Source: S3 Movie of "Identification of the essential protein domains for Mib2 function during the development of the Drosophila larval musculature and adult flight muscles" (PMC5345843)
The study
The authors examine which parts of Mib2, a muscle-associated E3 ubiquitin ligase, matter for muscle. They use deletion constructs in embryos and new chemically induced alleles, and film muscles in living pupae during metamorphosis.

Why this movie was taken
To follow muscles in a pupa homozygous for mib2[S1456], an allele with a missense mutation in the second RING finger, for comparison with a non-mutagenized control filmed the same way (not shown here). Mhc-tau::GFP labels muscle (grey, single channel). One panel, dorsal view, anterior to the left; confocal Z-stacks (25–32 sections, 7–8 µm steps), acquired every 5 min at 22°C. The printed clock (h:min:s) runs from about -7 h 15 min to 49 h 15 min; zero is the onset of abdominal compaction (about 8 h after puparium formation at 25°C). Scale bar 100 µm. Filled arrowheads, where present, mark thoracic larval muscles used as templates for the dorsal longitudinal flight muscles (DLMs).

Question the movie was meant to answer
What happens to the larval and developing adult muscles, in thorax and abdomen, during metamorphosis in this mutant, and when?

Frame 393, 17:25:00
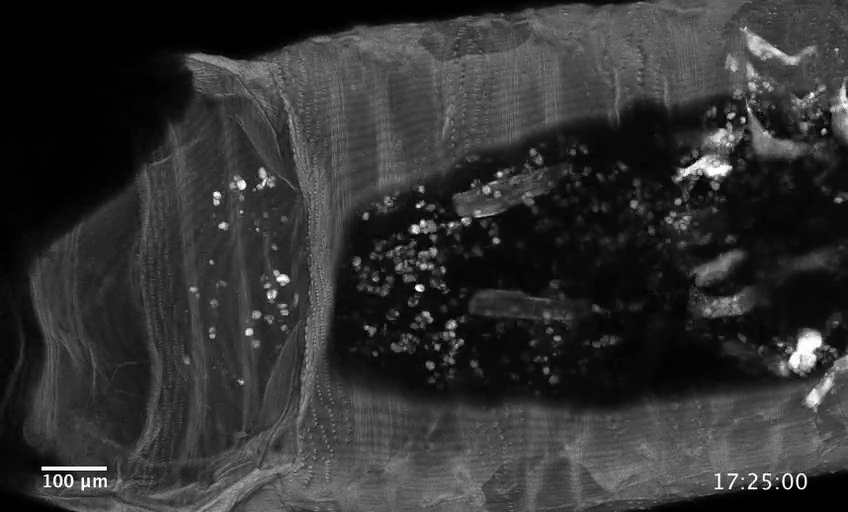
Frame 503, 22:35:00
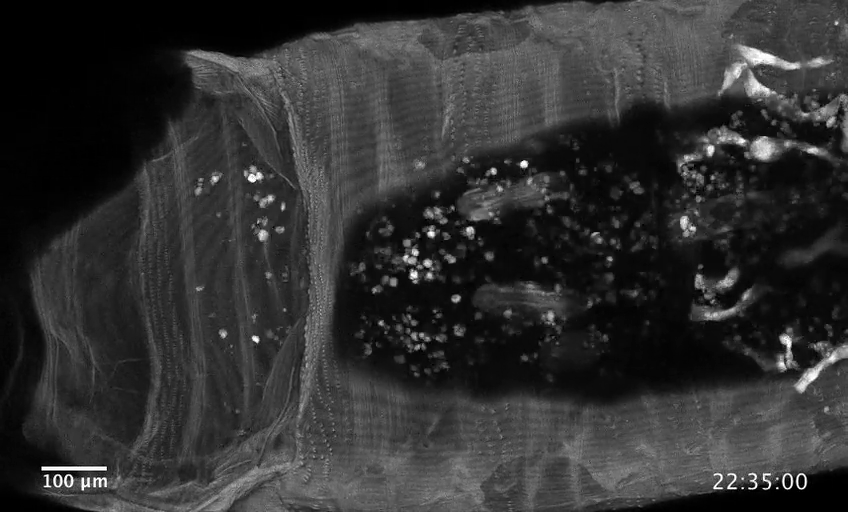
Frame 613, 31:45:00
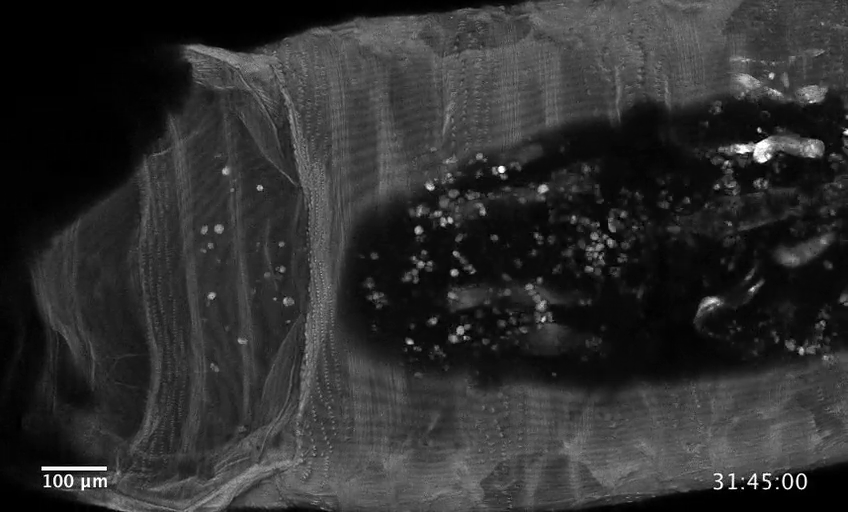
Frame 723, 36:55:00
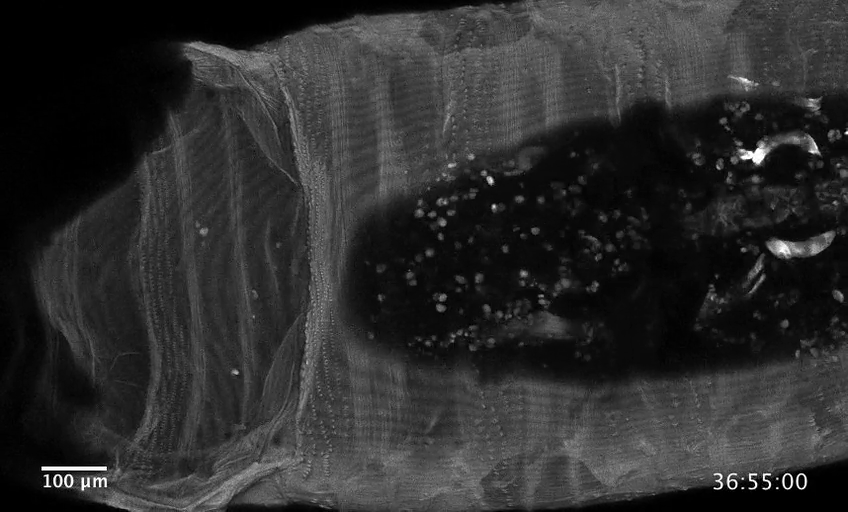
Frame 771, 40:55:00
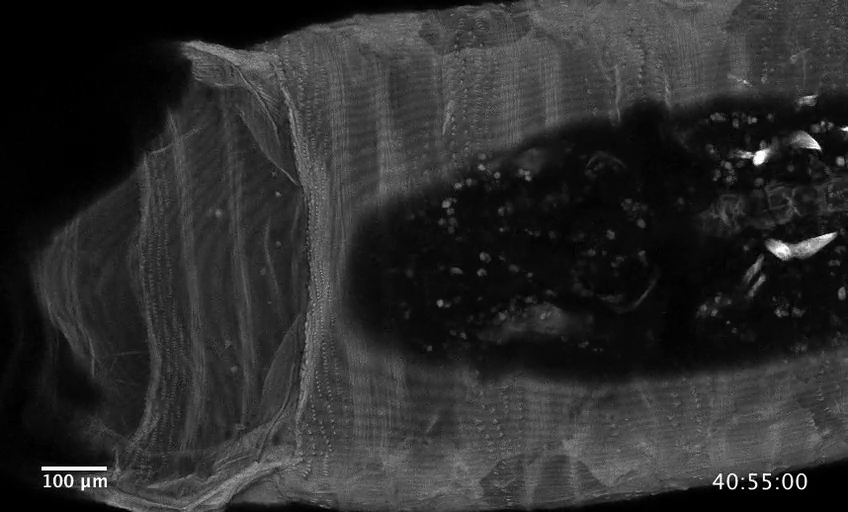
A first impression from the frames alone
Damage falls on larval-derived, tendon-anchored muscles and spares the DVM and heart. Two muscle groups inherited from the larva fail, the template-derived DLMs and the persistent abdominal muscles. A DVM, which forms without a larval template, persists and becomes more distinct to 49:15. The heart also persists although it is remodelled from larval tissue, so larval origin alone does not explain the vulnerability. Larval origin plus anchorage to remodelling tendon cells would fit all four cases (inference). The abdominal muscles fail about 10 h or more before the DLMs, so DLM loss cannot cause the abdominal defect.

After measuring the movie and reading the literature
Flight muscle precursors die; other muscles mostly outlast them
In this fly mutant the flight muscles built on larval muscles vanish while another flight muscle set still forms during filming, but the paper's adult sections show that set damaged too and most persistent belly muscles survive in the films, so damage does not simply follow larval origin.

The tests that would decide the proposed cause were not possible here: tissue-specific rescue, template ablation, a tendon marker and later filming. What can be judged is which muscles are lost, and when.

The mutant loses its dorsal longitudinal flight muscles (DLMs), which are built on surviving larval fibres, while at least one dorso-ventral muscle (DVM) is still present. This holds in 3 of 3 mutant pupae filmed and 0 of 2 controls. In S3 the DLM signal falls from 48 and 61 at 28:25 to background by about 41 h, while the pupal case keeps its brightness and the left DVM doubles; control DLMs stay measurable. In S5 the DLM region falls from 43 to 15 as the DVM rises from 16 to 50. The heart remains visible.

Sparing is less secure. The right DVM in S3 fades late, from 32 to 15, beside the bright pupal case, so loss and movement cannot be separated. My DVM box also failed to detect the labelled DVM in control S2.

The abdominal claim is weaker. In S3 one anterior bundle fragments at about 18-24 h, but two muscles beside the heart survive to the end. They are 64 and 91 px long against 114-145 px for the large S1 muscles, yet a control S2 muscle has a similar aspect ratio and segments are not matched. In S4, where DLMs go earliest, long abdominal muscles remain at 54:20. Abdominal muscles fail as a group in 0 of 3 mutants. The timing shows only that DLM loss did not cause one bundle's breakdown.

The proposed rule therefore fails. The paper's Fig 6 shows variable DVM loss in homozygous adults, the first reader's own refutation condition, and the text says abdominal persistence is unaffected. DVMs also attach to tendon cells (established knowledge), so anchorage would not separate them from DLMs.

The better reading (inference, about 75%) is a graded need for Mib2 in flight-muscle maintenance, strongest in DLMs; the authors say much the same. Weak attachment is their suggestion and remains untested. The nearest outside result, PMC4785973, shows yki knockdown destroying the most dorsal DLM precursors in all 16 samples while ventral-template DLMs stay intact, and Cp1 knockdown killing two thirds of persistent abdominal muscles. Larval origin does not set one shared fate.

What remains unremarked is the abdominal appearance in a single S1456 pupa, which may be individual variation.

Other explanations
1. First reader's rule (larval origin plus remodelling tendon anchorage), about 5%. For: DLM loss in 3 of 3 mutants; one fragmented abdominal bundle. Against: adult DVM loss, its own refutation test; abdominal muscles not failing as a group in 0 of 3 pupae; DVMs also attach to epidermal tendon cells (established knowledge).
2. Attachment weakness graded by load or timing, about 35% as the mechanism beneath the best explanation; untested. For: rounded DLM remnants in S5, short bowed S3 abdominal muscles, the authors' stripe analogy. Against: no tendon marker; integrin-marked attachment sites looked normal in hypomorphic embryos.
3. Abdominal appearance is individual variation, normal remodelling or field-edge and depth effects, about 65% for that part. For: control A1 muscles also fade beside the thorax; a control S2 muscle has a similar aspect ratio; atrophy to about +50 h is normal (PMC4785973); only one pupa. Against: S3 muscles look short and thick rather than thin.
4. Bleaching, focus or clearing artefact for DLM loss, under 2%: case brightness flat, left DVM brightens in the same stack, repeats in S4 and S5.

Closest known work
Nearest: PMC5345843 (source, opened): same DLM loss, DVMs in pupae, heart; differs by reporting adult DVM loss and unaffected abdominal persistence. 
Nearest outside it: PMC4785973 (opened, passages): yki RNAi makes the most dorsal DLM precursors disintegrate (n=16, all) by about +45 h while DLMs from more ventral templates stay intact and persistent abdominal muscles become thinner. Cp1 RNAi kills 66.7% of 48 persistent abdominal muscles. So larval-derived muscles need not share one fate, and loss of persistent abdominal muscle is a known kind of defect. Other genes.
PMC3759402 (opened, passages): Rab11 loss reduces DLMs and often removes DVMs; the sets are affected to different extents.
PMC12045603 (abstract only): form3 loss stretches tendon cells and larval muscles retract and round. PMC4855724 (abstract only): doomed and persistent abdominal muscles.
Left as new: only the unremarked abdominal appearance in one S1456 pupa.

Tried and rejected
A global threshold merged pupal case with muscle in the mutant abdomen. The local-background version worked for S3 and S1 but merged tergite edges and blood cells in S2, S4 and S5, so there are no five-movie statistics; a check is a visual comparison only. The S2 DVM box did not detect its labelled DVM, and the S4 DLM box is invalid after about 37 h. A tighter S3 right-DVM box fell but cannot separate fading from movement. One script failed on an import. Segments could not be matched between movies, so no rate of abdominal failure is claimed.

